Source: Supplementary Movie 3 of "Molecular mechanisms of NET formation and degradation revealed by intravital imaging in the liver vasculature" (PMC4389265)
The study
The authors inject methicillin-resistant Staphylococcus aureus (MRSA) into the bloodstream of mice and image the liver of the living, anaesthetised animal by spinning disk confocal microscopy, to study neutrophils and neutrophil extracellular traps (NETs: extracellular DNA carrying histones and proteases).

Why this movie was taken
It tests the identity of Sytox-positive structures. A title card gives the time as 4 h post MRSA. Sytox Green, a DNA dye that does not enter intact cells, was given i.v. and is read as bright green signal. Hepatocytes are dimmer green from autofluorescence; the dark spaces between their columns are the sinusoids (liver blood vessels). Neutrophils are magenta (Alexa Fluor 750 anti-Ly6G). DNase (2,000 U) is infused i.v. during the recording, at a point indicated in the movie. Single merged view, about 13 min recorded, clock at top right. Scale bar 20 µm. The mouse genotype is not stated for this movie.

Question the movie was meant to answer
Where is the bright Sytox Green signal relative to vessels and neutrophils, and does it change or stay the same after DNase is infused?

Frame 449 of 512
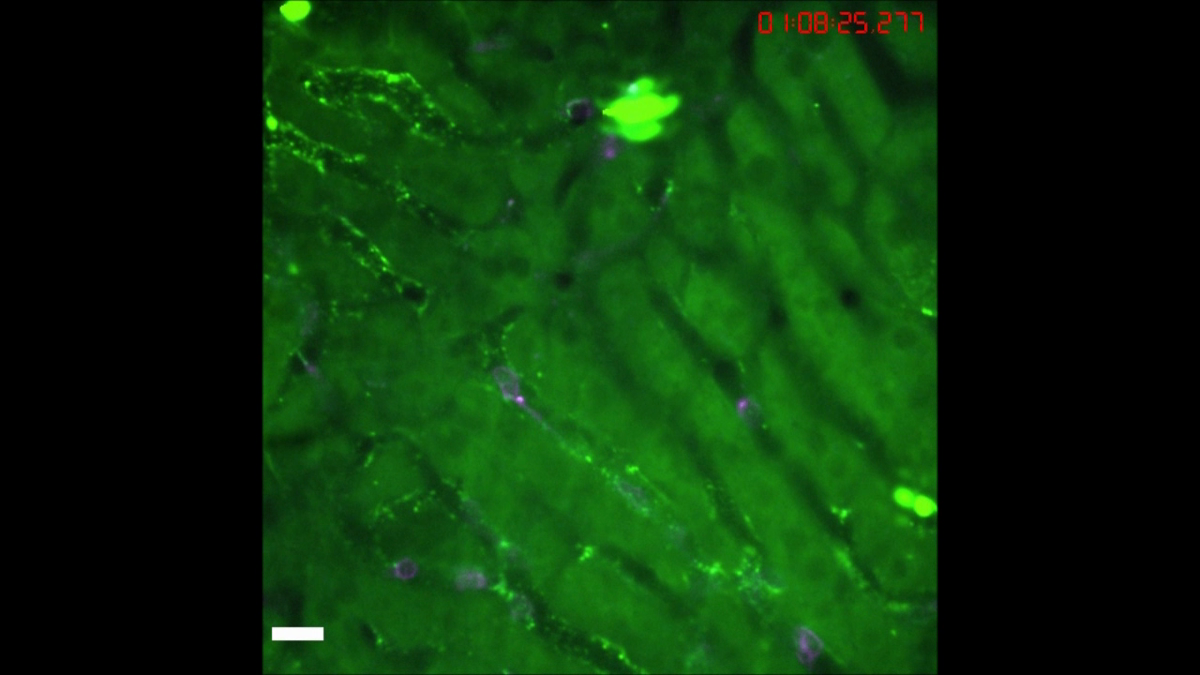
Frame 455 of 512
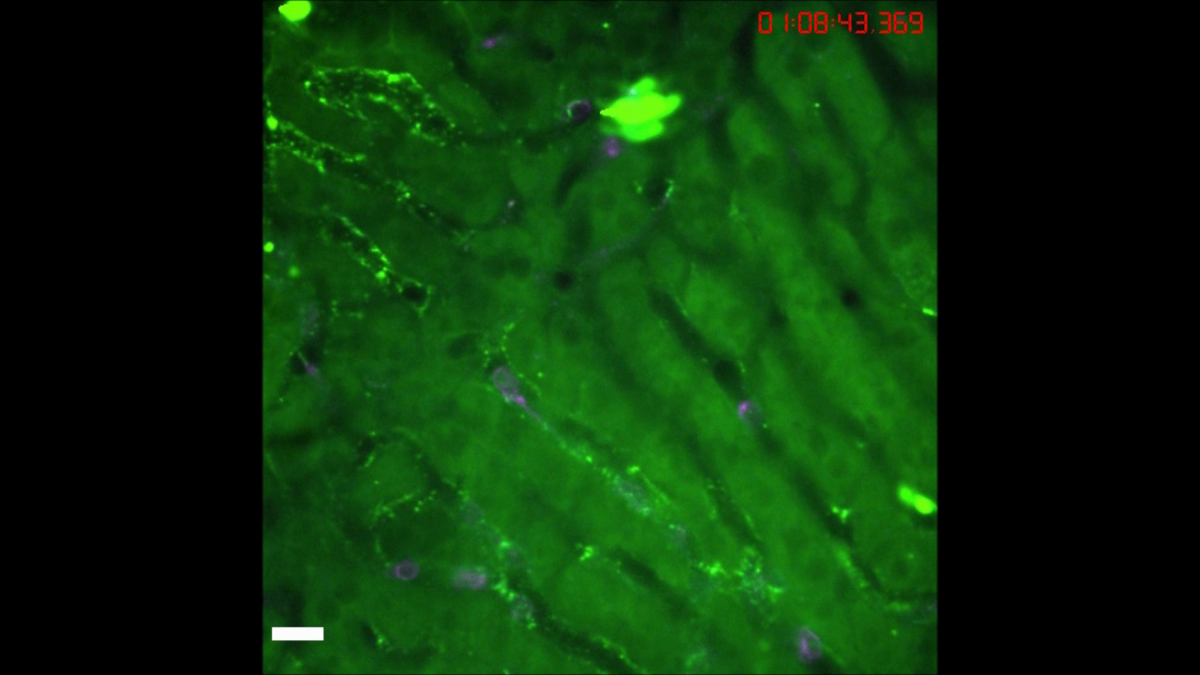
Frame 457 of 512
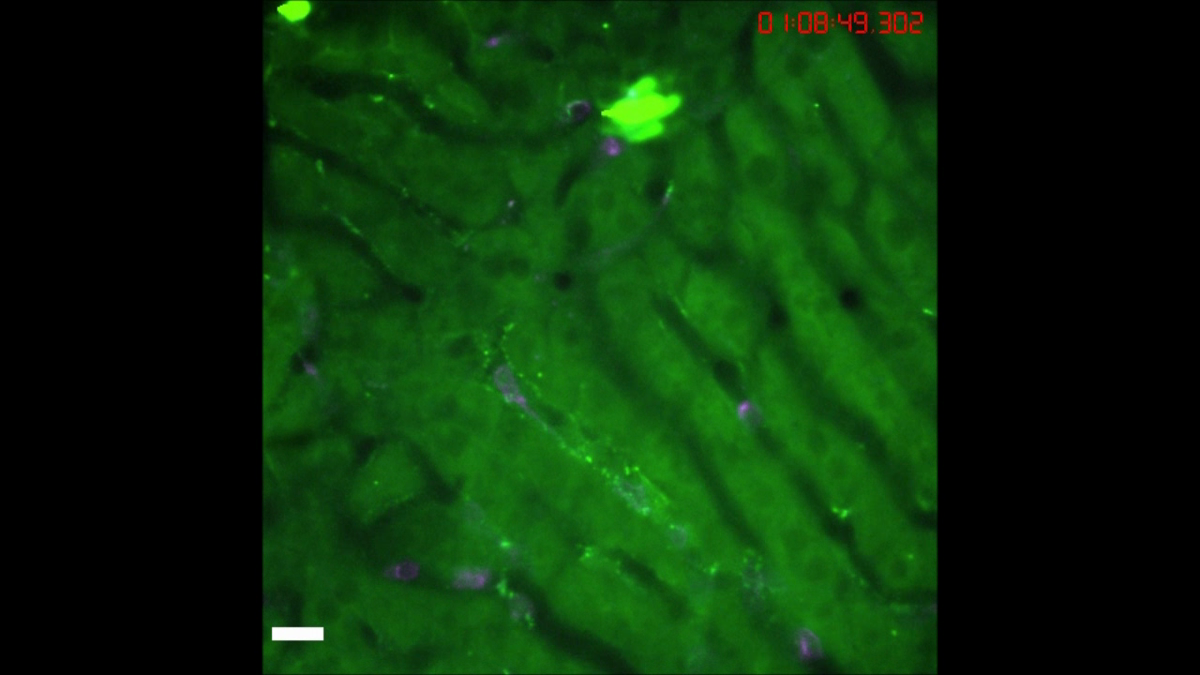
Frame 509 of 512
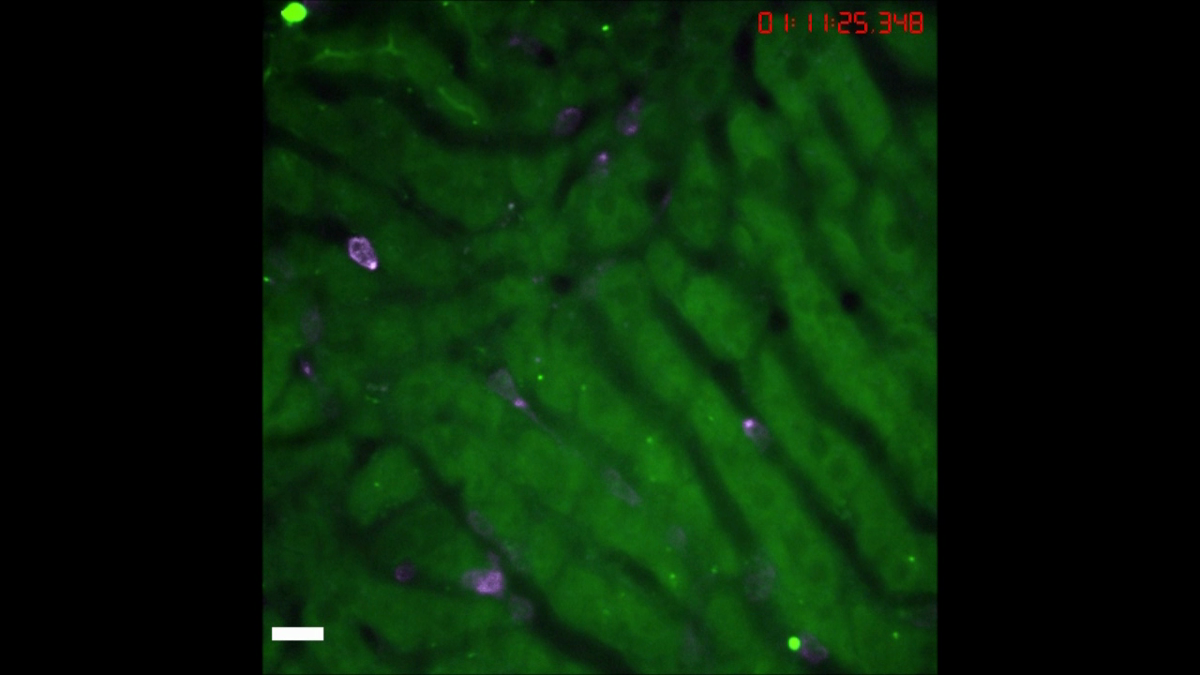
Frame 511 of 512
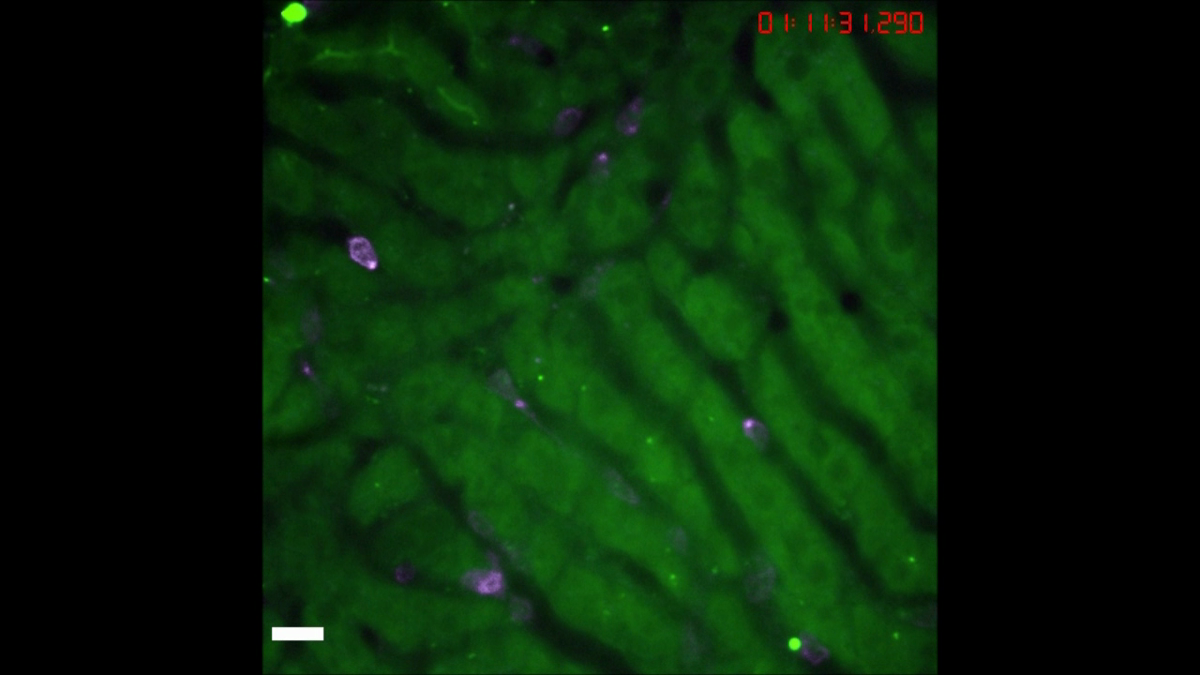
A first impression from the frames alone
Wall DNA in the central sinusoid looks as bright or brighter just before it disappears, while neighbouring vessels have already cleared. Between frames 455 and 457 most vessels lose their Sytox beads. In the same interval the central sinusoid keeps its beads, and in the close-up they look larger and brighter than in 455. They are nearly gone by 463. This vessel also stained last, so a blood-borne agent probably reaches it late. A rise before the loss would need a further cause. Residual dye pushed out of the line ahead of the enzyme could restain the DNA. Early nicking or loosening of chromatin could open dye-binding sites before fragments leave. A brief focus shift is the simplest rival. The sequence could separate enzyme arrival from flow stripping, because a flow pulse would be expected to act on connected vessels almost together.

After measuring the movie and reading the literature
Green haze drifts past as wall DNA clears
In one nearly stagnant liver vessel, as DNase stripped DNA from the walls, a faint green haze drifted through the vessel just before it cleared; it may be loosened DNA, but injected fluid thinning the blood could look the same.

The test that would settle this is missing. No vehicle infusion or plasma tracer accompanies these movies, so what follows separates what is seen from what is guessed.

Seen: between frames 455 and 457, one 6 s interval, Sytox beads in the upper-left, lower-left and lower-right vessels lose roughly 40-75% of their contrast. Those in the central sinusoid hardly change, then fade over frames 459-465. The first reader's lag is right. The brightening is largely misplaced: 8 of 27 central beads are more than 20% up at 457, no more than in ordinary images (2-10 of 27). At the upper end 9 of 17 are up at 459 against 0-6 of 17 before, for a single image, so a brief local bead rise cannot be dismissed. What clearly rises is the space between the beads. The lumen fills with diffuse green, from the lower right to the upper left, and empties in that order, at roughly 4 um/s. That is one vessel in one animal.

Inferred: DNase loosens stained DNA, and the material drifts past in a near-stagnant channel. I put this at about 45%. Movie 4 gives limited support. At its first DNase-labelled image vessels brighten slightly, then fall, while elastase and histone do not rise. But only 5 of 18 vessel segments pass z>3, against 3 of 108 in control images, and the gain is the same near beads and away from them (correlation with bead coverage 0.17). That does not favour local shedding; material from upstream or fluid thinning the red cells would both fit. In the main movie, 1 of 5 DNA-poor vessels brightened and the pooled set did not, which argues against pure dilution. Yet the central lumen had already stepped up at frames 439-441, about 48 s before its neighbours cleared, and DNase timing is not marked in the margins. Dilution or altered flow stays a close rival at about 35%. A focus shift is unlikely: the front moves, and Movie 4's rise survives registration.

The source paper reports only the loss of wall DNA. The nearest paper I opened, PMC4221155, already saw massive cell-free NETs in flow after intravenous DNase, absent from the non-DNase group, and suspected upstream release. What remains new is small: a drifting haze timed against bead loss in a single liver sinusoid. Vehicle and heat-inactivated DNase, with an inert far-red plasma tracer and faster imaging, would decide it.

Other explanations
1. Injected fluid or a flow change thins red cells, so the lumen absorbs less green: about 35%. For: Movie 4's rise is not bead-dependent; the step at 439-441; green only would be expected. Against: main-movie DNA-poor vessels, 1 of 5 brightens (0.69->0.78 at 455, largest one) and pooled they do not (0.682, 0.713, 0.681, 0.648 at 453-459); central haze exceeds its flanks.
2. Residual Sytox pushed from the line stains DNA: about 10%. For: 9 of 17 upper-end beads up at 459. Against: the 27 central beads do not gain. Untested.
3. Nicking opens wall chromatin and raises dye binding: about 5%. Same evidence for and against as 2.
4. Focus shift: about 5%. For: sharpness dip at 457; Movie 4 moved 2 px at 291 and 1 px at 293. Against: a moving luminal front, opposite sign in neighbours; Movie 4's rise survives registration (0.740->0.778) and is absent in the other two channels.
The large green body present from about frame 421 is a possible alternative DNA source; its visible streak at 459 runs away from the central vessel.

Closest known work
PMC4221155 (opened): nearest. Intravital SYTOX Orange in septic mice; in some cases massive cell-free NETs were seen in flow after i.v. DNase I, not in the non-DNase group; PBS did not change anchored NETs. Same: stained DNA in flow after DNase. Differs: LPS, caecal venules, 30 s imaging with 90 s pauses. Left as new: haze timed against bead loss at 6 s in 1 liver sinusoid.
PMC9702877 (opened): NET DNA degrades in serum to mononucleosomal circulating DNA; in vitro, no i.v. DNase imaging.
PMC4389265 (source, opened): loss only.
PMC10242134 (not opened; search abstract): engineered NET-degrading DNase.

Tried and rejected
General bead brightening: not supported, with the 9 of 17 upper-end exception at one image. Movie 4 rise as bead-dependent: tested, came out against. Main-movie red channel as an independent channel: rejected, it tracks green. Movie 5 as infusion control: rejected, dye wash-in raises vessels and hepatocytes. DNase label in the main movie margins: absent. Sytox brightening on digestion: nothing on point in one search.

